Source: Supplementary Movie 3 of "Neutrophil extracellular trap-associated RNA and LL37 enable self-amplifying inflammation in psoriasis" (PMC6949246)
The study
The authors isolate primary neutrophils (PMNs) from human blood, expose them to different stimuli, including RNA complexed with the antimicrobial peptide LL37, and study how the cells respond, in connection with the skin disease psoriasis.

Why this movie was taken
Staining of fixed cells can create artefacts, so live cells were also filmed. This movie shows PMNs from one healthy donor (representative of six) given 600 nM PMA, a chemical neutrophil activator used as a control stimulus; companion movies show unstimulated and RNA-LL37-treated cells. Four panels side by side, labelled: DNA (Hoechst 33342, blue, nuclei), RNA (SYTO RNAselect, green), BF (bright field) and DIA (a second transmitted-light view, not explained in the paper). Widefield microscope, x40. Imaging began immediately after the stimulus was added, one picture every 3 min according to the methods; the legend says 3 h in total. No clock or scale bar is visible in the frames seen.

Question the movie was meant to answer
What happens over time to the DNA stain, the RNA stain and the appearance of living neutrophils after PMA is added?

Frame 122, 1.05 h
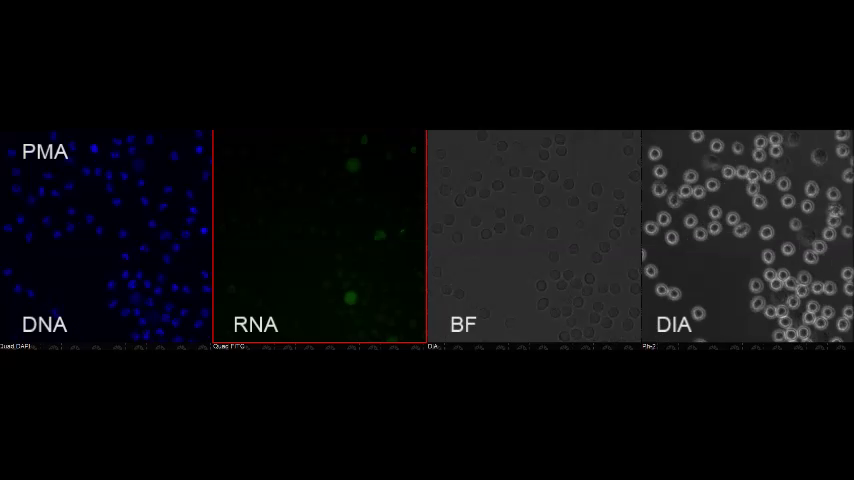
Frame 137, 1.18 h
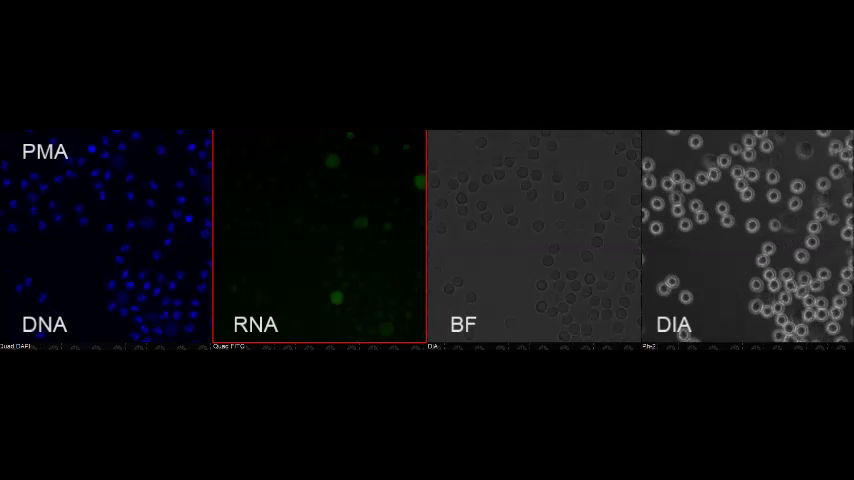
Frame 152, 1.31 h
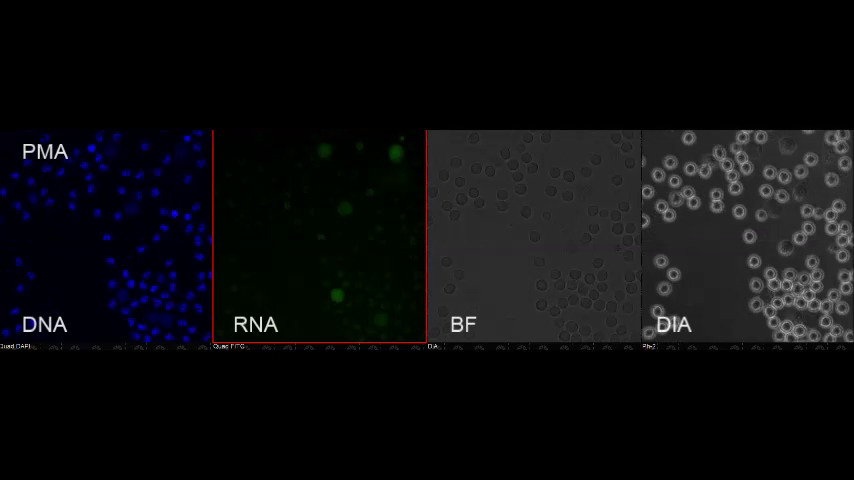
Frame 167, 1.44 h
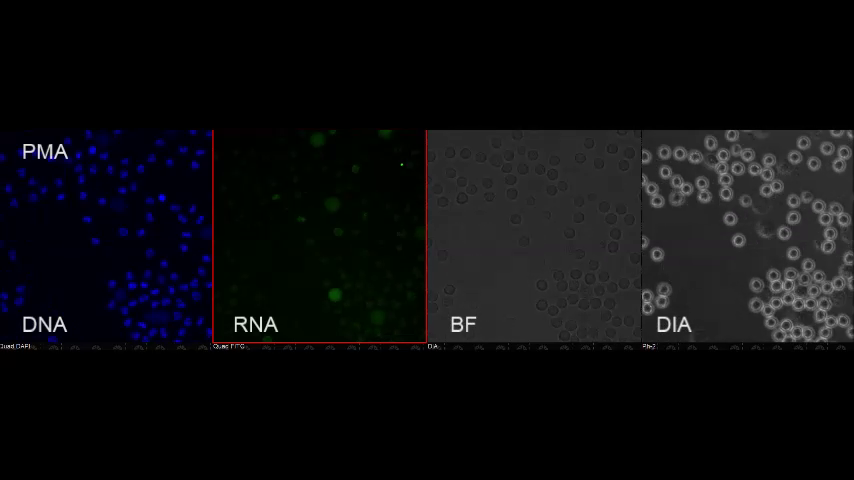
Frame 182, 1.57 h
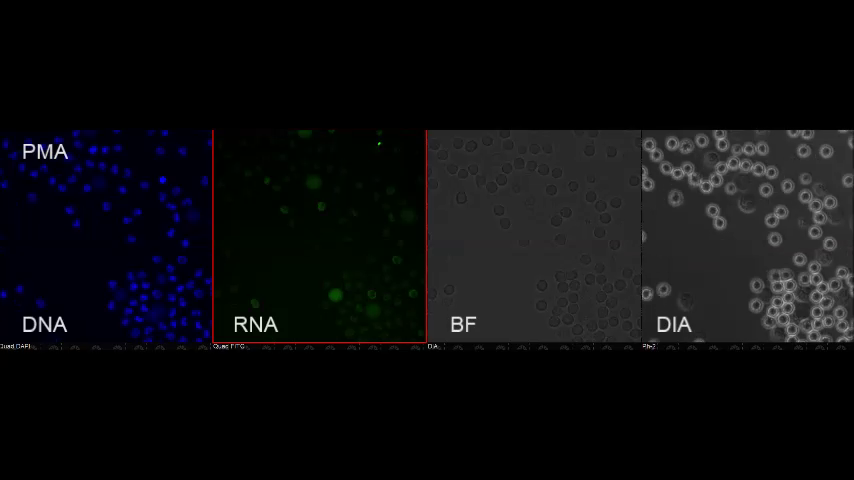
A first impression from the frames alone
SYTO RNAselect signal rises over compact nuclei while cells are still refractile. Faint SYTO appears over compact, lobed nuclei from about 1.05 h and is clear in about two-thirds of refractile cells by 2.21 h. One cell at the edge of the cell-free area carried SYTO signal while refractile and only later lost its rim, with no further SYTO gain. Gross membrane failure is therefore unlikely to be the only cause. Hypotheses: PMA makes nuclear or perinuclear RNA more accessible to the dye; an early, selective permeability or dye-efflux change precedes lysis; or the dye loads slowly. Strong SYTO stayed rare in the unstimulated companion movie, but that movie has a darker display and only one donor is shown.

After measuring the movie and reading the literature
RNA dye brightens neutrophils before visible rupture
In one PMA movie, an RNA dye slowly brightened over the nuclei of most neutrophils that still looked whole, and usually jumped further when a cell lost its bright outline; why the slow part happens, and whether PMA causes it, is untested because the control movie is displayed too dark.

What cannot be tested comes first. Nothing here shows what causes the early signal or that PMA does: there is no impermeant dye, no live RNase test, and the untreated movie has 90 to 100% of its green pixels clipped to zero.

What is seen, in one PMA movie from one donor with 25 distinct pictures: neutrophils with a bright phase rim gain SYTO over their nuclei. Median signal is near zero for about seven pictures, passes the off-cell null at about frames 107 to 122, and reaches 12.9 display units at frame 256, where 33 of 48 refractile cells exceed 10. It is centred on the nucleus. Within cells, 44 of 47 linked rim-kept stretches rise, though stretches overlap.

The reader's claim that rim loss brings no further gain is not the rule. Of 14 tracked losses, 10 gained more than 10 units by the picture after loss, three gained 6 to 8 and one fell. A stricter test gave 9 of 12 against 5% of 139 rim-kept intervals. It was chosen after a one-picture test gave p=0.19 in PMA (7 of 18 gained more than 5) and p=0.018 in RNA-LL37 (10 of 19). Nor is the early rise universal: 5 of the 14 were at or below 5 units just before losing the rim. So most, not all, cells show two stages.

I favour dye access for the slow stage (0.65, inferred). SYTO follows Hoechst across cells after onset, RNA-LL37 cells rise in similar pictures, and 9 of 32 untreated refractile cells end above 5. Fixed resting neutrophils hold SYTO-stainable RNA, and the dye was used at 50 uM with no wash described. Against plain loading: SYTO lags while Hoechst triples; in rim-kept stretches Hoechst rose only 119 to 136 while SYTO rose 2.6-fold; only 28% of 71 untreated stretches rose, with clipping. The RNA-LL37 rise is uneven and added RNA confounds it. A PMA-driven change therefore stays open.

The clock is doubtful: 25 pictures at 3 min is 72 min, not 3 h.

Fig. 3e shows dim green cells under PMA without comment, and S3F shows granular RNA before release. The nearest paper opened, PMC5529471, already separates dye entry from NET release, with an impermeant dye and bacteria. What is left as new is the graded rise of this RNA dye in rim-bearing cells. The practical value is a caution: a green cell in such movies need not have released a NET.

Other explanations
1. Lysis alone: not the whole cause, since 9 of 14 tracked cells exceeded 5 units before rim loss and 44 of 47 rim-kept stretches rose. 5 of 14 did not exceed 5, so lysis may suffice for some cells. Small pores before rim loss remain possible. As whole cause 0.05.
2. PMA makes nuclear RNA more available or more abundant: not excluded. For: nuclear pattern, lag. Against: RNA-LL37 rise, late gain in 9 of 32 untreated cells, RNA stainable in fixed resting cells. 0.15.
3. DNA binding by the dye as chromatin changes: reviewers raised weak DNA binding and the near-perfect Hoechst match; PMA nucleoli kept much of their signal after RNase (Fig. S3A). Could be what is stained. Contributor 0.3.
4. Hoechst bleed-through: SYTO about 0.2 with Hoechst at 94, 13 with Hoechst at 145, and green jumps at rim loss. 0.05; display curves unknown.
5. Display change, focus or compression: background stays 2 to 8 while cells rise and random spots stay low until late. Unlikely for PMA; clipping invalidates the untreated comparison.
6. Dye or light toxicity: untreated cells gain late; the related SYTO 13 causes neuron death within 3 h (another cell and dye). Contributor 0.3.

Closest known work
Nearest: PMC5529471 (opened by passages): live neutrophil imaging in which Sytox Green enters before DNA release with live S. aureus, and some permeable cells never release. Same separation of dye entry from release; different stimulus and an impermeant dye. Left as new here: a graded rise of a permeant RNA dye over nuclei while the rim is kept, followed usually by a jump.
PMC6949246 (source, opened): same cells and dye; reports granular RNA before release, not a graded nuclear rise.
PMC11239898 (same group, passages): SYTO RNAselect marks RNA in fixed resting neutrophils, weak DNA binding admitted; live staining was done after PMA, so loading was not followed.
PMC6138659 (passages): live PMA NETosis; chromatin decondensation starts at about 56 min, is maximal at 82, membrane ruptures at about 116 min. Internal change before rupture; the passages read do not mention SYTO.
PMC3599614 (passages): SYTO 13 with Hoechst in time-lapse; SYTO 13 toxic to neurons.
PMC7132277 was not available; PMC7502743 and PMC5423591 seen only as search openings.

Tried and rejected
Matching Fig. 3e to frames to fix the clock: fields do not match. Using the unstimulated movie as a matched control: clipped. Two measurement scripts printed nothing, likely from a slow filter, replaced in a check. One-picture step test: not significant in PMA (18 losses, p=0.19), p=0.018 in RNA-LL37 (19 losses). I then ran a two-picture test requiring a consistent rim state, chosen after seeing that result; it left 12 losses in PMA and only 3 in each other movie, so the strict jump is tested in PMA only. The 14 tracked losses include possible mis-links, such as the one that fell. An untreated bright cell could not be followed back before picture 21.

